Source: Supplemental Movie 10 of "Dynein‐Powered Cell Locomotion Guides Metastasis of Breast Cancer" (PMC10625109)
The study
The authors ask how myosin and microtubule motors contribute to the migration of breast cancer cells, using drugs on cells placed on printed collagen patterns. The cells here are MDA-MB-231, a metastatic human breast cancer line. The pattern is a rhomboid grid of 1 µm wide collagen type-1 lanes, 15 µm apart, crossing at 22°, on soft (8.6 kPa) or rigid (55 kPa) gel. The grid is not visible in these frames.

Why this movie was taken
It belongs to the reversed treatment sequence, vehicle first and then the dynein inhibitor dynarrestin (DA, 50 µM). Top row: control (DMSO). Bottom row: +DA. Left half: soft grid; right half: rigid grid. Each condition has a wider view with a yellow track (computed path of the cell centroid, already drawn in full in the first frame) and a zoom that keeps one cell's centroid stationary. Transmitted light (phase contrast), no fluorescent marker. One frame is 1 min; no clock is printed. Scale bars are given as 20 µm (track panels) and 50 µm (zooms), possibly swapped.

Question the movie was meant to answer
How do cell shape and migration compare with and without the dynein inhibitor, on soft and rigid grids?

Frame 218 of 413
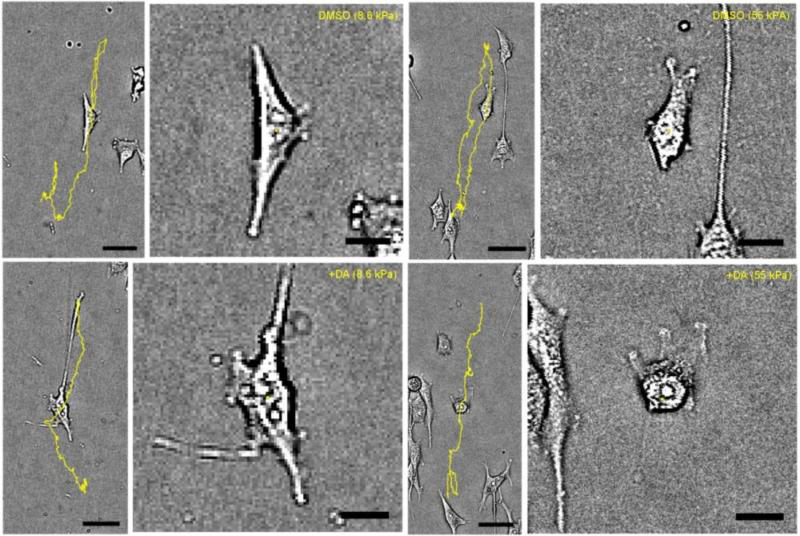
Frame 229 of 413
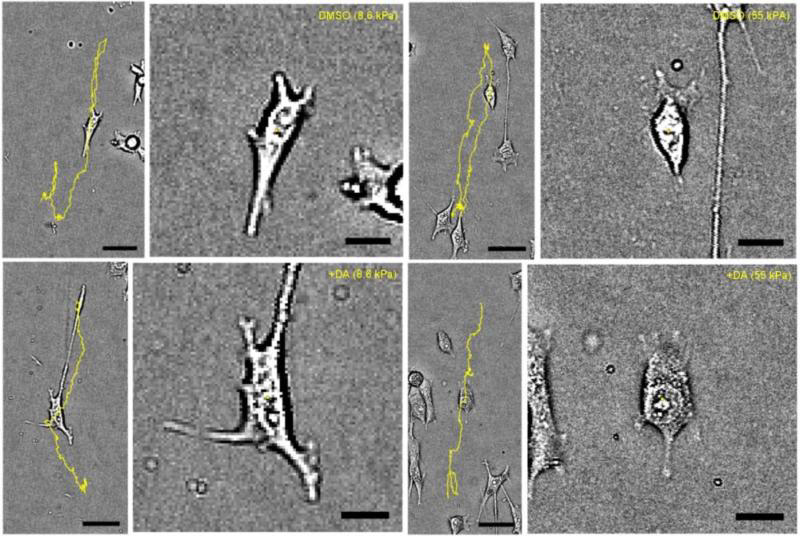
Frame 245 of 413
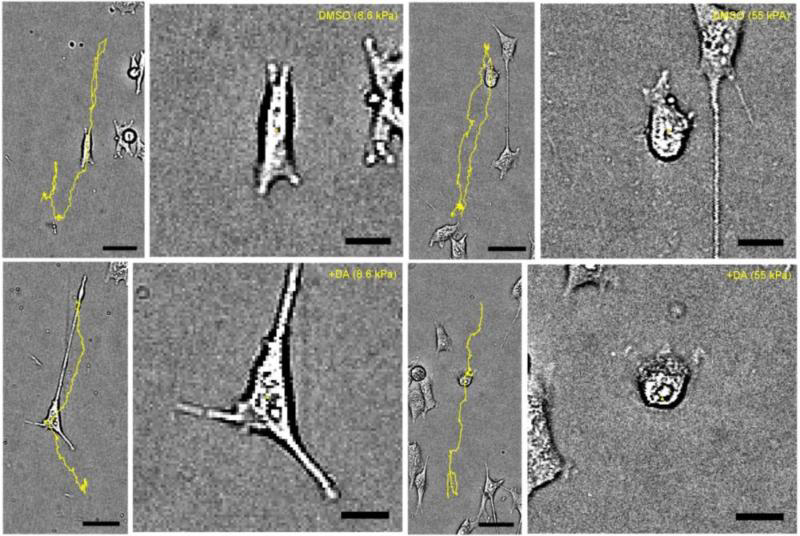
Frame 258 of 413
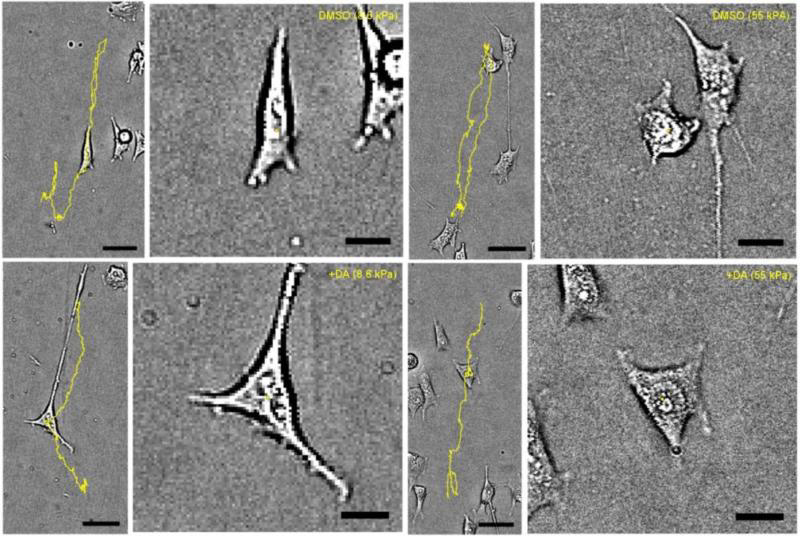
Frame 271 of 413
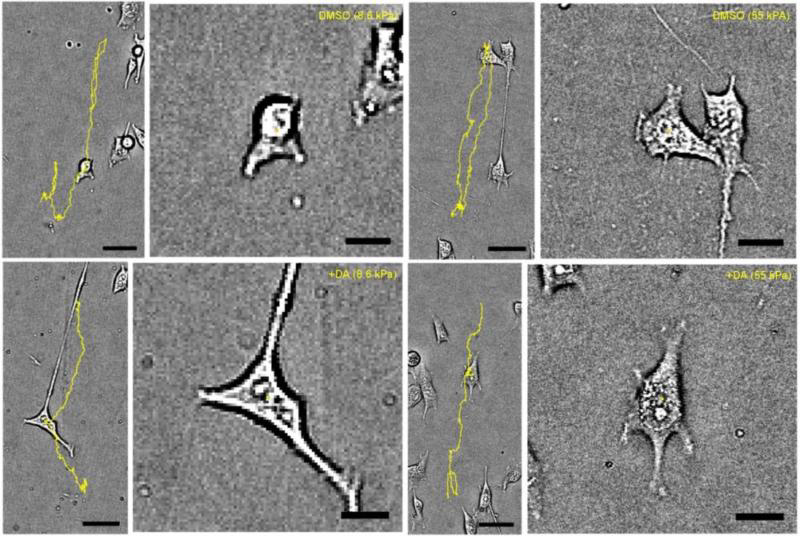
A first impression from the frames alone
A bystander cell in dynarrestin stays round for about three hours without visible division. Seen: a large, round, granular cell sits at nearly the same place from about frame 212, and a similar round cell is still there in late sheets (320, 354, 406). The rounded control neighbour divided within about 45 min (about frames 37-81). The notes do not mention this cell. Established knowledge: dynein is needed for spindle organisation, chromosome alignment and checkpoint silencing, so its inhibition prolongs mitosis. Inference: this may be mitotic arrest, which would be an internal sign that the drug is active in the dish. A dead, loosely attached or permanently rounded cell is the main alternative, and the resolution is low.

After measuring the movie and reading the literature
Long-lived round cell travels with its neighbour
In the dish with the dynein blocker, one cell really does stay round without dividing for at least three and a half hours, but it travels beside a crawling neighbour, shows no clear dividing nucleus, and one cell in an untreated dish stayed round even longer, so this single cell is not evidence that the drug blocked cell division.

The tests that would settle this cannot be done here: there is no DNA or viability label, and one dynarrestin-alone movie holds one such cell. My numerical plate test also failed, giving the same values for a known mitotic cell. The conclusion is therefore narrow.

A cell that stays round for hours can be stuck in mitosis, or it can have died or lost its grip. The first reader suggested mitotic arrest, which would show that the drug was working.

The round cell is real. It appears at the panel edge at about frame 178 and is followed as one ring from frame 205 to the end, 208 minutes, without dividing. There are no repeated frames or large jumps. One control neighbour in the same movie divides about 48 minutes after rounding.

The description is wrong on one point. The cell does not stay in place: it moves 80 pixels, roughly 100 µm, while a fixed speck stays still, and it moves pressed against a crawling cell. It enters already round, so its start is unknown.

Its interior is dull and mottled, without a lasting plate by eye, unlike the bright control mitosis. One measured cell that rounded in Movie 5 is near background brightness too. But brightness is a weak guide: a long-lived round cell in control Movie 2 is brighter than a true mitosis there.

That control cell matters most. In vehicle on the same rigid gel, two normal divisions take about 40 and 70-80 minutes, yet one cell stays round on its neighbour for about 4.5 hours. This meets one of the reader's own refuting conditions, with n = 1. It is not a perfect match: it moved only about 18 µm and may be an abnormal division. A small dark body also rides a control cell for about 7.5 hours.

The paper does not report mitosis or rounding under dynarrestin. Figures 2, 3, S2 and S7 show shape and migration. Its caspase test used blebbistatin, and most round cells there carry no signal, so round does not mean apoptotic. That loss of dynein function prolongs mitosis is known: LIC2 depletion does so in HeLa.

I give about 65% to a rounded, non-mitotic cell carried by a neighbour, and about 18% to mitotic arrest, which is unsupported but not excluded. The long rounding and the shared movement are seen; the cell's state and the cause are untested. As evidence that dynarrestin acts in this dish, this one cell has little weight.

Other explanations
1. Mitotic arrest by dynein inhibition (about 18%). FOR: mitotic size, smooth round outline, at least 208 min against 48 min in the one same-movie control division and about 40 and 70-80 min in two Movie 2 divisions; dynein-subunit depletion gives arrests over 80 min and deaths after more than 4 h. AGAINST: entry not seen, dull mottled interior, no lasting plate by eye, travels with a neighbour, 1 DMSO cell round for longer. A mitotic cell can also hug and move with a neighbour, so carriage alone does not exclude it.
2. Death during mitotic arrest, or exit from mitosis without re-spreading (about 12%). FOR: would leave a round, dull, granular body. AGAINST: no preceding mitosis in view; cannot be told from the main reading here.
3. Different objects at different times (about 3%). AGAINST: continuous track; edge cropping leaves a small doubt.
4. Free floater or debris (about 2%). A real floater appears at frame 62; this object persists for hours.

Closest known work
Nearest opened paper: PMC4956306: LIC2 depletion in HeLa about doubles time from nuclear envelope breakdown to anaphase; about 80% of mitotic cells stay over 80 min in metaphase and about half of the arrested cells die. Same idea (loss of dynein function prolongs mitosis); differs in siRNA, HeLa and labelled chromosomes against one unlabelled cell. What is left as new: nothing established; at most a possible single case with a different inhibitor in MDA-MB-231.
PMC10625109 (source, opened): same movie, migration only. PMC12121739 (opened): spindle poles in MDA-MB-231, dynein needed for centrosome clustering, no dynarrestin. PMC6510450 (abstract only): dynarrestin also binds PTPIP51, so off-target effects are possible. PMC3312890 (abstract only): astrocytes collect and engulf dead cells; engulfment, different cell type.

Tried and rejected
Splice, duplicate frames, drift: rejected. Plate detection by anisotropy and orientation: failed its positive control, not used. Interior brightness as a mitosis marker: rejected across movies, because the long-lived Movie 2 round cell is brighter than a true mitosis. Zoom panel for a sharper view: only a sliver of the cell enters, frames 322-340. Other rounding in DA panels: a right-edge cell rounds for about 15 min near frames 256-270 and re-spreads; a small body in DA soft is round from about 334 to 370 and re-elongates; 0 clear divisions, so no DA division time exists to compare. Literature on dynarrestin and mitosis: no timing paper found.

